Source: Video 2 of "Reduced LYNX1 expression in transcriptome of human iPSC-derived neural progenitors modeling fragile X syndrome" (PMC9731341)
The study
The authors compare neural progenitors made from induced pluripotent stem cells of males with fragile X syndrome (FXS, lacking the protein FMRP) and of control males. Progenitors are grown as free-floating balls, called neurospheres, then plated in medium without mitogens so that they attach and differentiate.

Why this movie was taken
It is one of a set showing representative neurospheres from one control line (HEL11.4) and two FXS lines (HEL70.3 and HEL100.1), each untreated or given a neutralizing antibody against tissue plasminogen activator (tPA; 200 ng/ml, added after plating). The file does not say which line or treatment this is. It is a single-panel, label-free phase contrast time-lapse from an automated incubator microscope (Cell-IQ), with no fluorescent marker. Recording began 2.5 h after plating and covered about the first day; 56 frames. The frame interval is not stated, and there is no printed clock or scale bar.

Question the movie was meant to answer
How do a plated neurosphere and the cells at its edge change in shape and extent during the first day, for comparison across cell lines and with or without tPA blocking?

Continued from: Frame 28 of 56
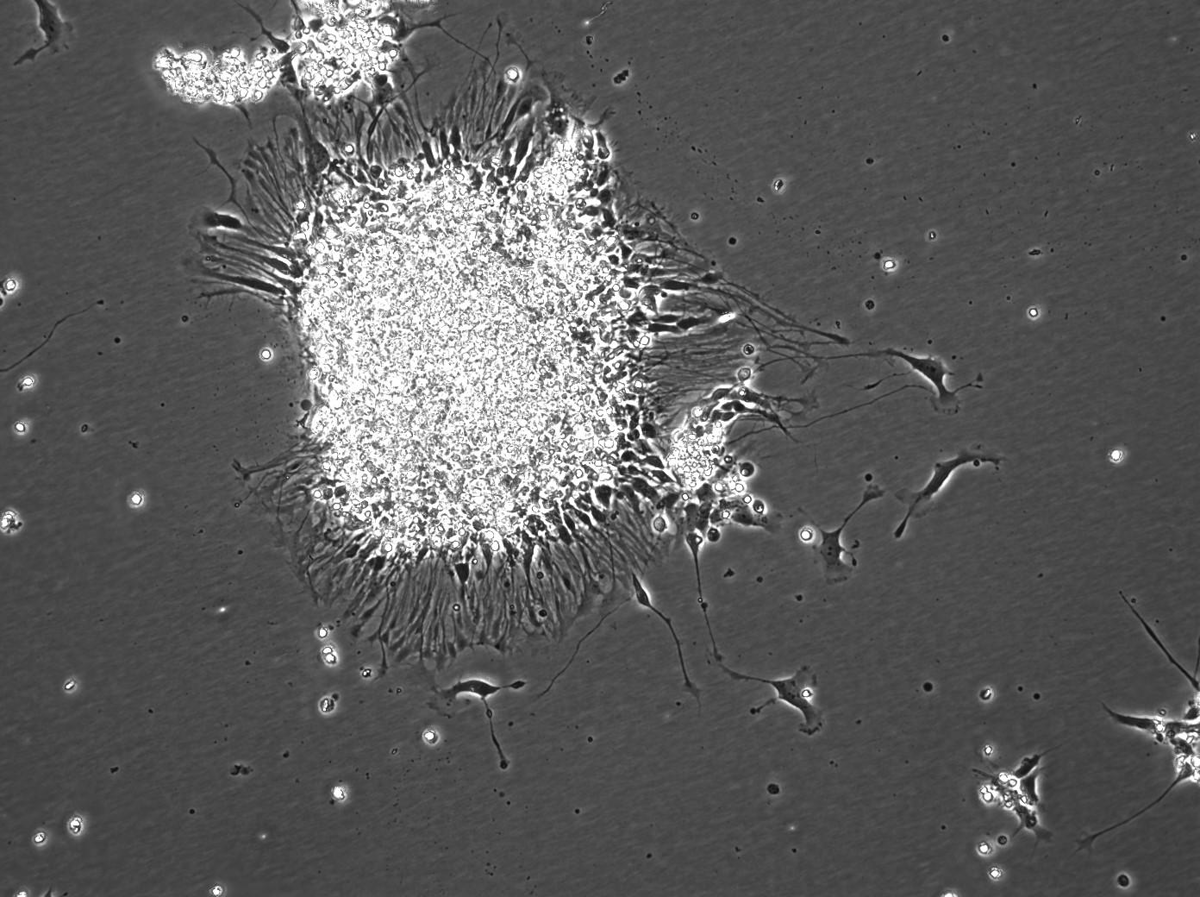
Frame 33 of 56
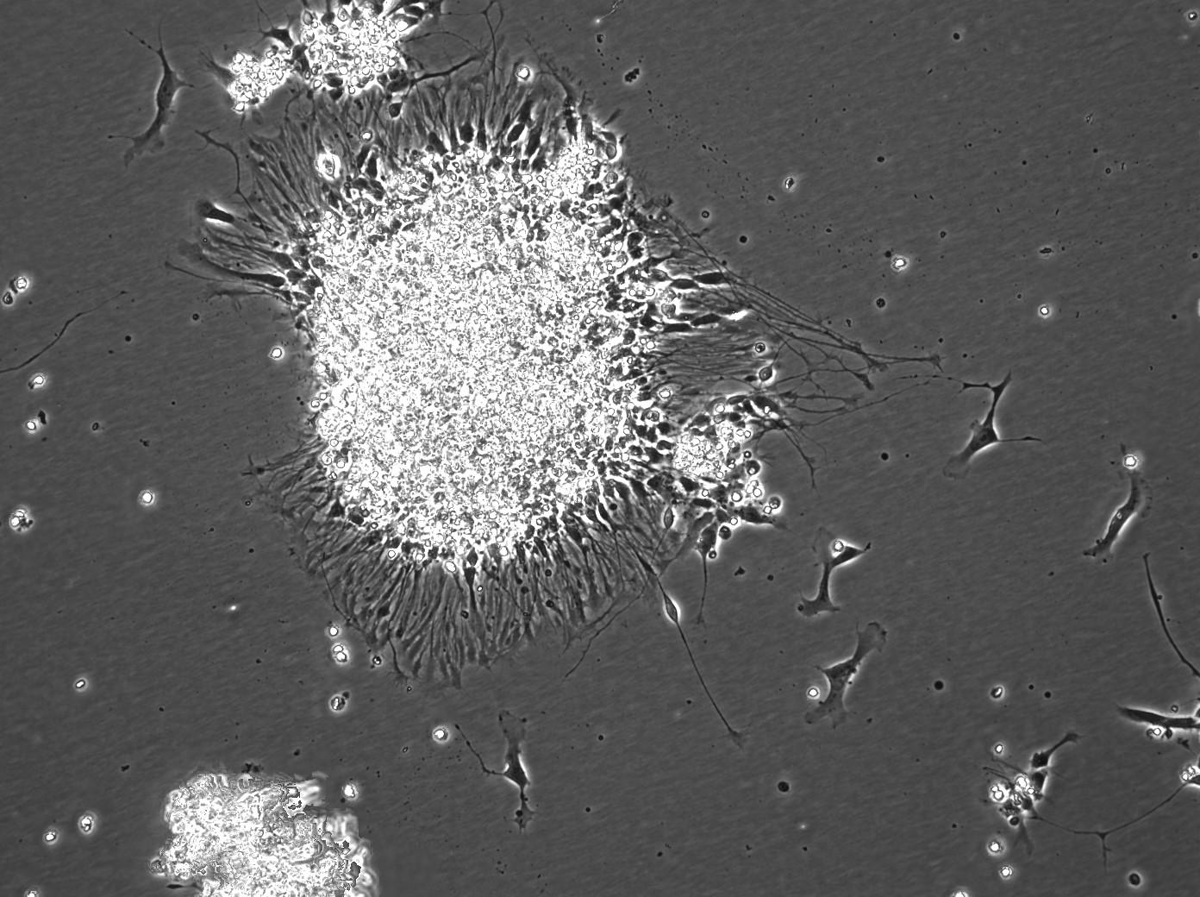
The sphere's outgrowth has resumed on the active flank, while most of its rim and core hold nearly steady. Rim processes there advanced along the route of the rear chain cell, fanning into branched tips beyond their former reach. They may be using its thread or deposited matrix as a guide, though undirected growth could look the same. Below them, the slender rim cell has lengthened its leading process and moved its body farther out, strengthening the case for translocation.

The free cells' contacts are brief. The elongated former leader swung against the rear chain cell, then separated and moved outward, which resembles contact inhibition of locomotion. Both lower cells again approached the rim and turned away. The process that met one cell's tail is now shorter and unlinked, so that contact was not stable.

The compact former leader has picked up a bright, rounded cell that had not moved since the recording began: once the migrant crawled against it, the rounded cell began to shift with it. Its long stillness was therefore weak attachment or inactivity, and a migrating cell's adhesion could break it loose.

The elongated outline beside the upper aggregate was brief, as expected if a loose clump drifted past its lobe. Another large mass arrives abruptly below the sphere, probably drifting unattached.

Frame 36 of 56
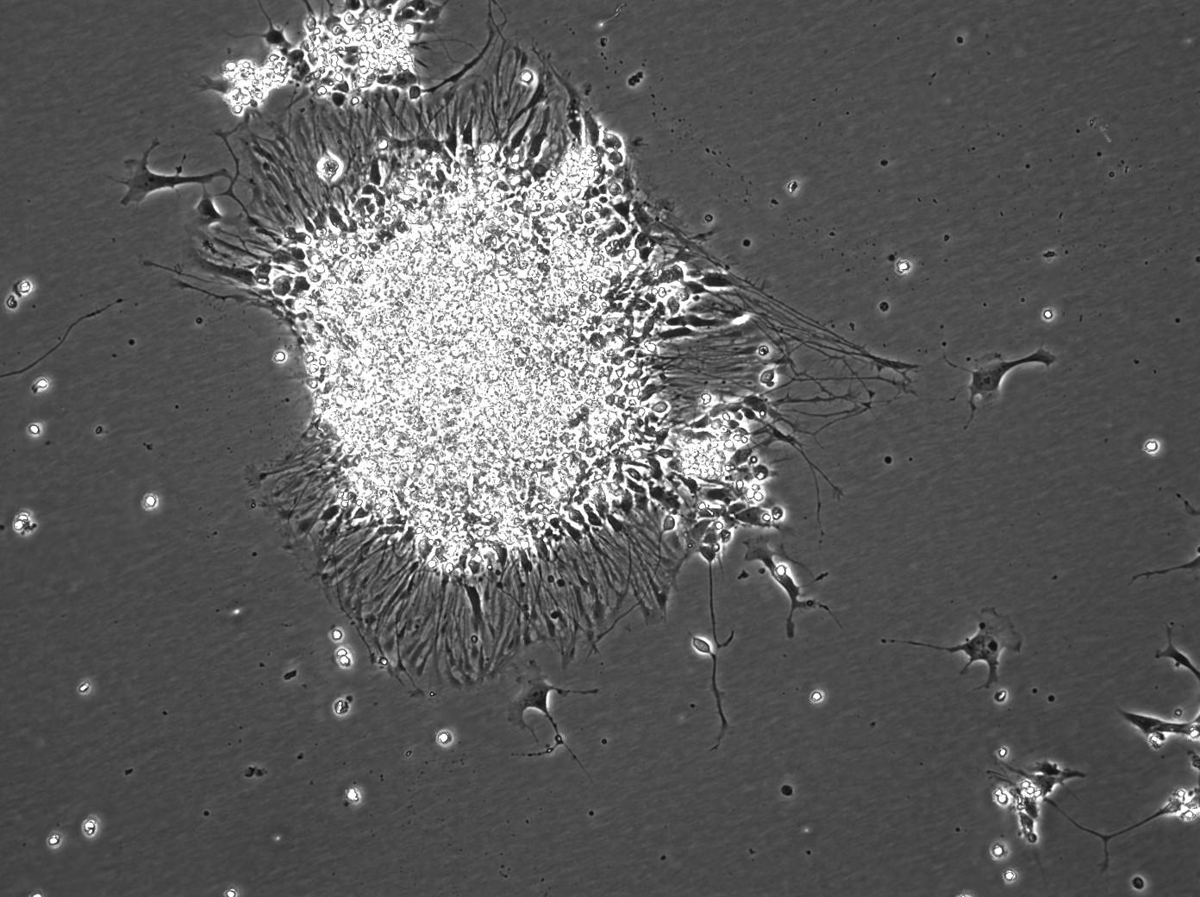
The sphere's rim is releasing cells in jumps rather than extending steadily. The slender cell below the active flank held its body still, then moved outward and sideways in one step; its trailing process no longer reaches the lower fringe, and it now lies along a process from beside the satellite. Actomyosin contraction probably freed the rear and carried the nucleus forward. At the upper-left fan, a compact rim cell has flattened at the outer edge, just as a free cell from beyond it turned back and touched the fan.

Meanwhile, the active flank's longest processes pulled back slightly after losing contact with the rear chain cell, which then crawled away, so the extension I described earlier has not lasted. Of the two free cells nearest the satellite, one reached its margin, still carrying its rounded cell, while the other left with a broad leading edge and a thin tail. The outermost former leader dragged a second rounded cell off its spot, then crawled on without it, so such attachments can also fail.

The core looks unchanged. The mass below vanished quickly, confirming drift.

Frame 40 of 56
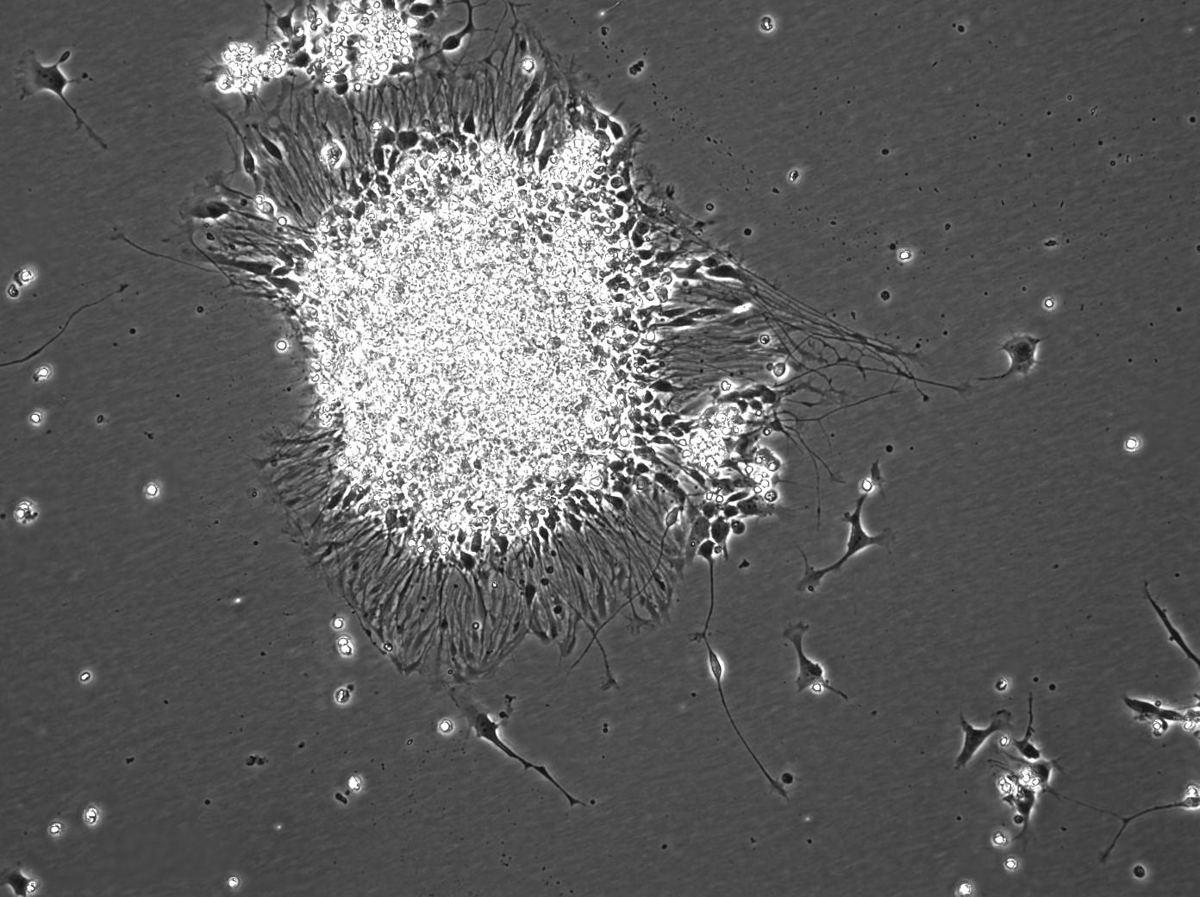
At least one of the free cells is still a cycling progenitor, because it divides here despite the lack of mitogens. The cell that had left the satellite with a broad leading edge withdrew its processes and rounded up, as expected when cells loosen adhesions for mitosis. Two smaller linked cells then appeared in its place, respread quickly and crawled apart, one toward the satellite and the other to the small lower cluster. The other migrant has left the satellite's margin again, still carrying its rounded cell.

The slender cell behaves differently: its leading process has grown steadily outward, and its body has followed without pause at less than half that pace, covering about its own length. Extension and nuclear advance therefore run together here, unlike its earlier single jump. The active flank's longest processes have advanced past their earlier reach after the rear chain cell touched them again, so their retraction was temporary. At upper left, the free cell has left the fan, but the flattened cell has stayed at its edge.

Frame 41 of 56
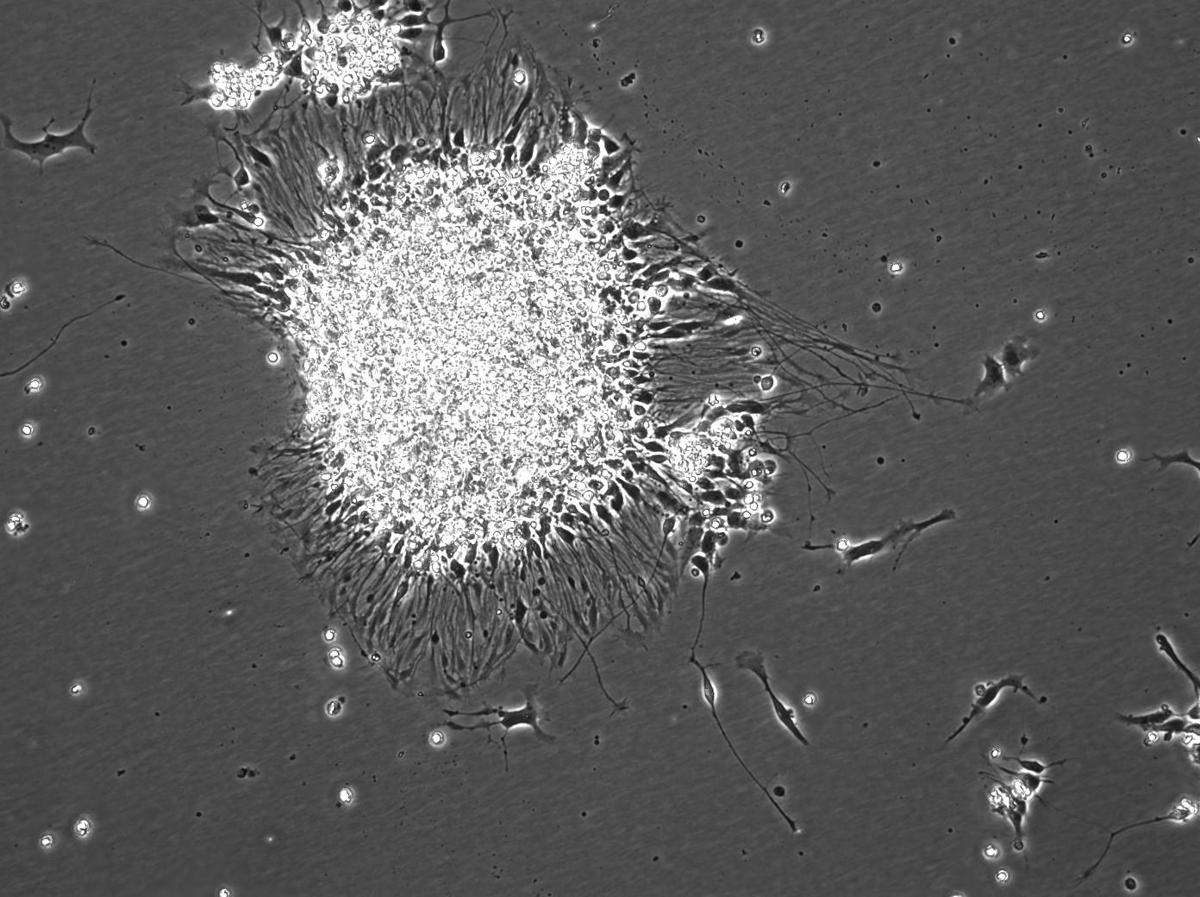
The core and most of the sphere's fringe hold steady over this short interval, while the free cells show that a second progenitor is still dividing. The rear chain cell had drawn in its long process and become compact; where it sat alone, two smaller cells now lie pressed side by side with a narrow cleft between them. It has almost certainly divided, although the fully rounded stage fell between frames, and no other free cell was near enough to arrive. The active flank's longest process has advanced slightly and now reaches the nearer of the pair.

The slender cell's leading process has lengthened again, and its body has followed by a smaller step, continuing the same coupled advance. One long upper-left process has also grown outward.

The lower free cell withdrew its long process and became multipolar as its body moved partly along that direction, probably by rear release and contraction, with new protrusions now competing. The cells beyond the satellite have turned and elongated, still without a shared outward direction.

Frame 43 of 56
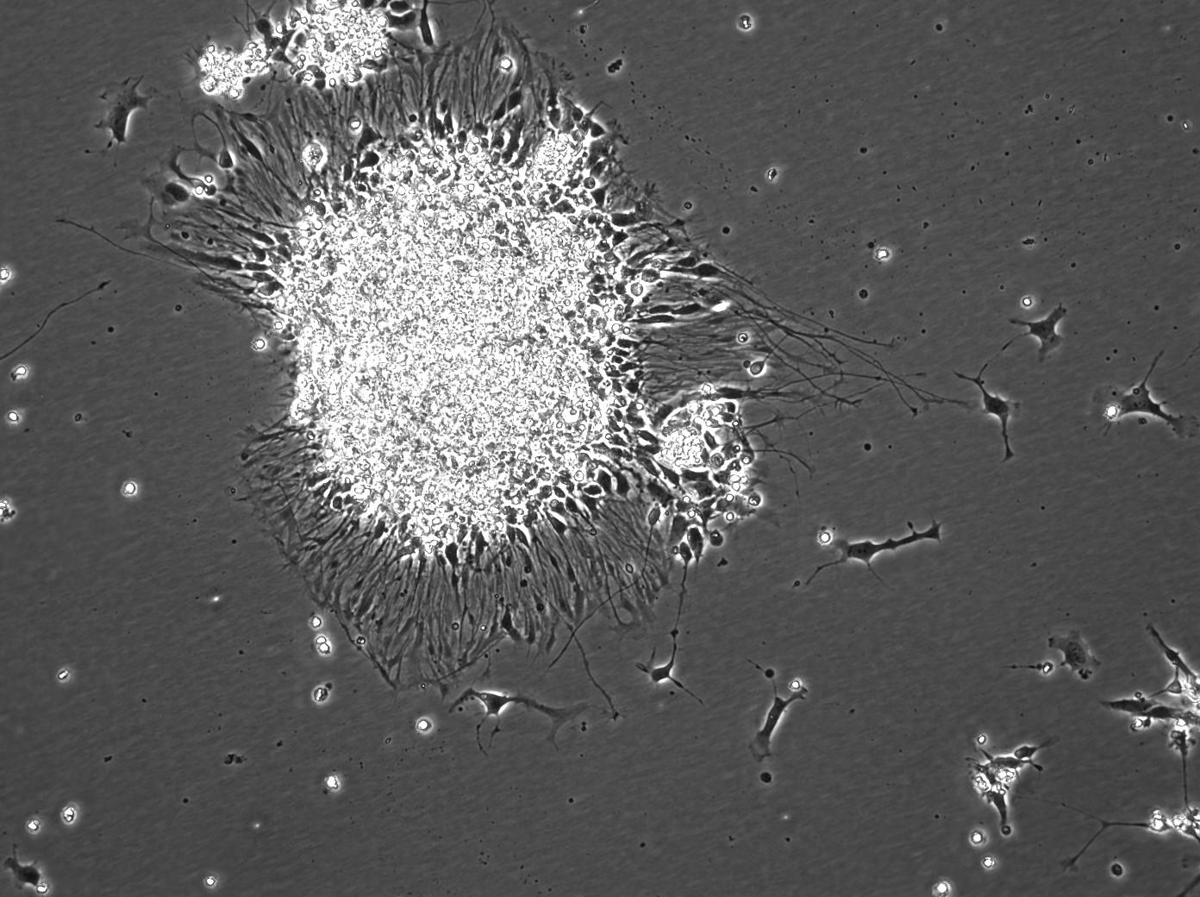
The rear chain cell did divide: the two small cells that replaced it have respread into multipolar forms and crawled apart, still joined by a thin process, as sisters often do. The active flank's longest processes reach about as far as before and come close to the nearer cell. The rest of the sphere's fringe holds steady.

The slender cell's advance has failed. One daughter of the earlier division, a broad flat cell, swung in against the rear of its body, and by then the long leading process had already lost much of its length. The slender cell, still on its trailing process, then became multipolar with only short branches, while the broad daughter moved away. Contact-induced collapse and repulsion could explain this. However, the contact was at the rear and the retraction at the front, and it may have begun first.

The other lower cell mainly redirected its protrusions, extending a broad one along the fringe. At upper left, the free cell elongated, then compacted closer to the fan, so attraction to the rim remains intermittent.

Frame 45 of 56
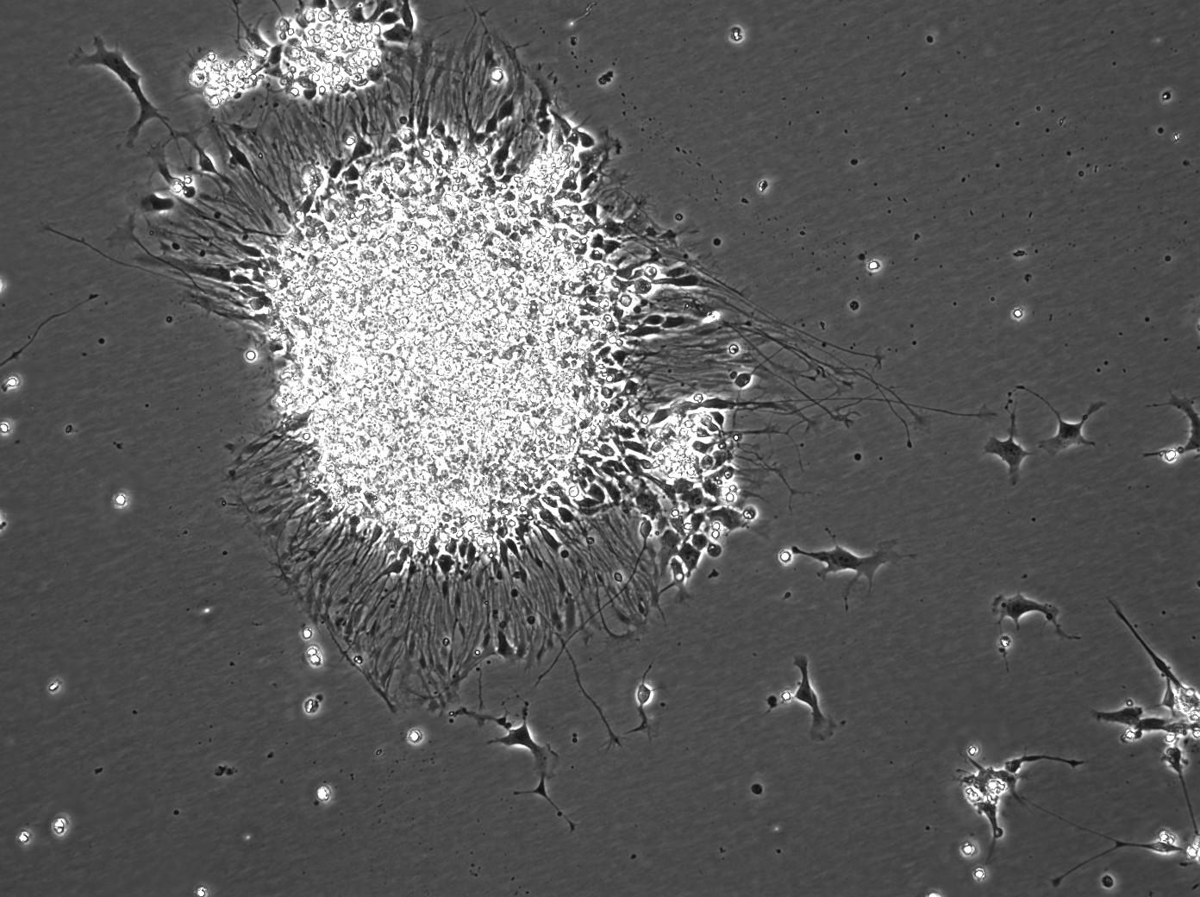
The sphere's body and most of its fringe remain steady, and turnover of protrusions is concentrated in the free cells. The slender cell, whose leading process had already failed, now loses its trailing link too. Its body becomes compact and bright with only short, thin processes, and moves slightly outward. Rear release fits this, but rounding before division is also possible. The broad daughter cell keeps moving away from it, so their separation has lasted.

The probable sisters came back almost side by side, then parted sideways with their thin processes still meeting, so their dispersal was not steady. Meanwhile the active flank's longest process advanced again, ending close to the nearer sister.

The cell along the lower fringe tips swung its broad front outward. It now leads to a smaller, branched thickening, either an expanded process or a second cell. At upper left, the free cell has stretched outward while its tail still reaches the fan, probably anchored there by lingering adhesion.

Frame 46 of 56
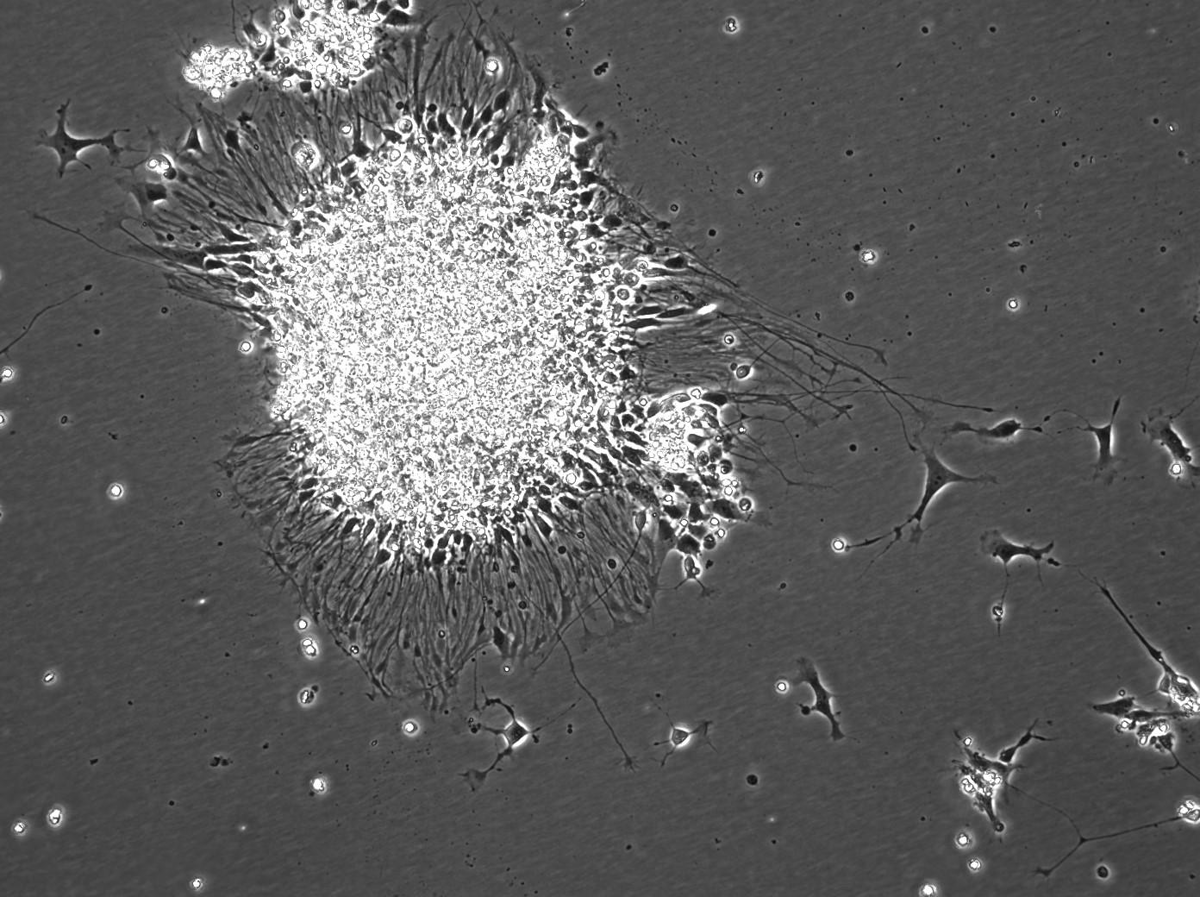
The sphere's body and rim hold steady while the free cells move quickly and change shape. The migrant near the satellite, a different cell from the broad daughter, has crawled outward to the tips of the active flank's longest processes, trailing a thin, beaded tail; at the tail's end is the rounded cell it picked up earlier. A second cell farther out also travelled with a rounded body on a stalk, as did one beyond the sisters. Such bodies are therefore stuck to migrating cells. At least two of them first sat still on the substrate until a migrant reached them.

The slender cell did not divide: it moved outward as one body and put out several short processes, so its compaction fits rear release and contraction better than mitosis. A long, thin process from the lower fringe meanwhile advanced past where that cell had been.

The probable sisters elongated and moved apart, their processes still nearly meeting. The lower cell's branched extension has swung toward the other side, with no separate body visible, favouring an expanded process over a second cell. At upper left, the free cell became multipolar, turning along the fan rather than dispersing straight outward.

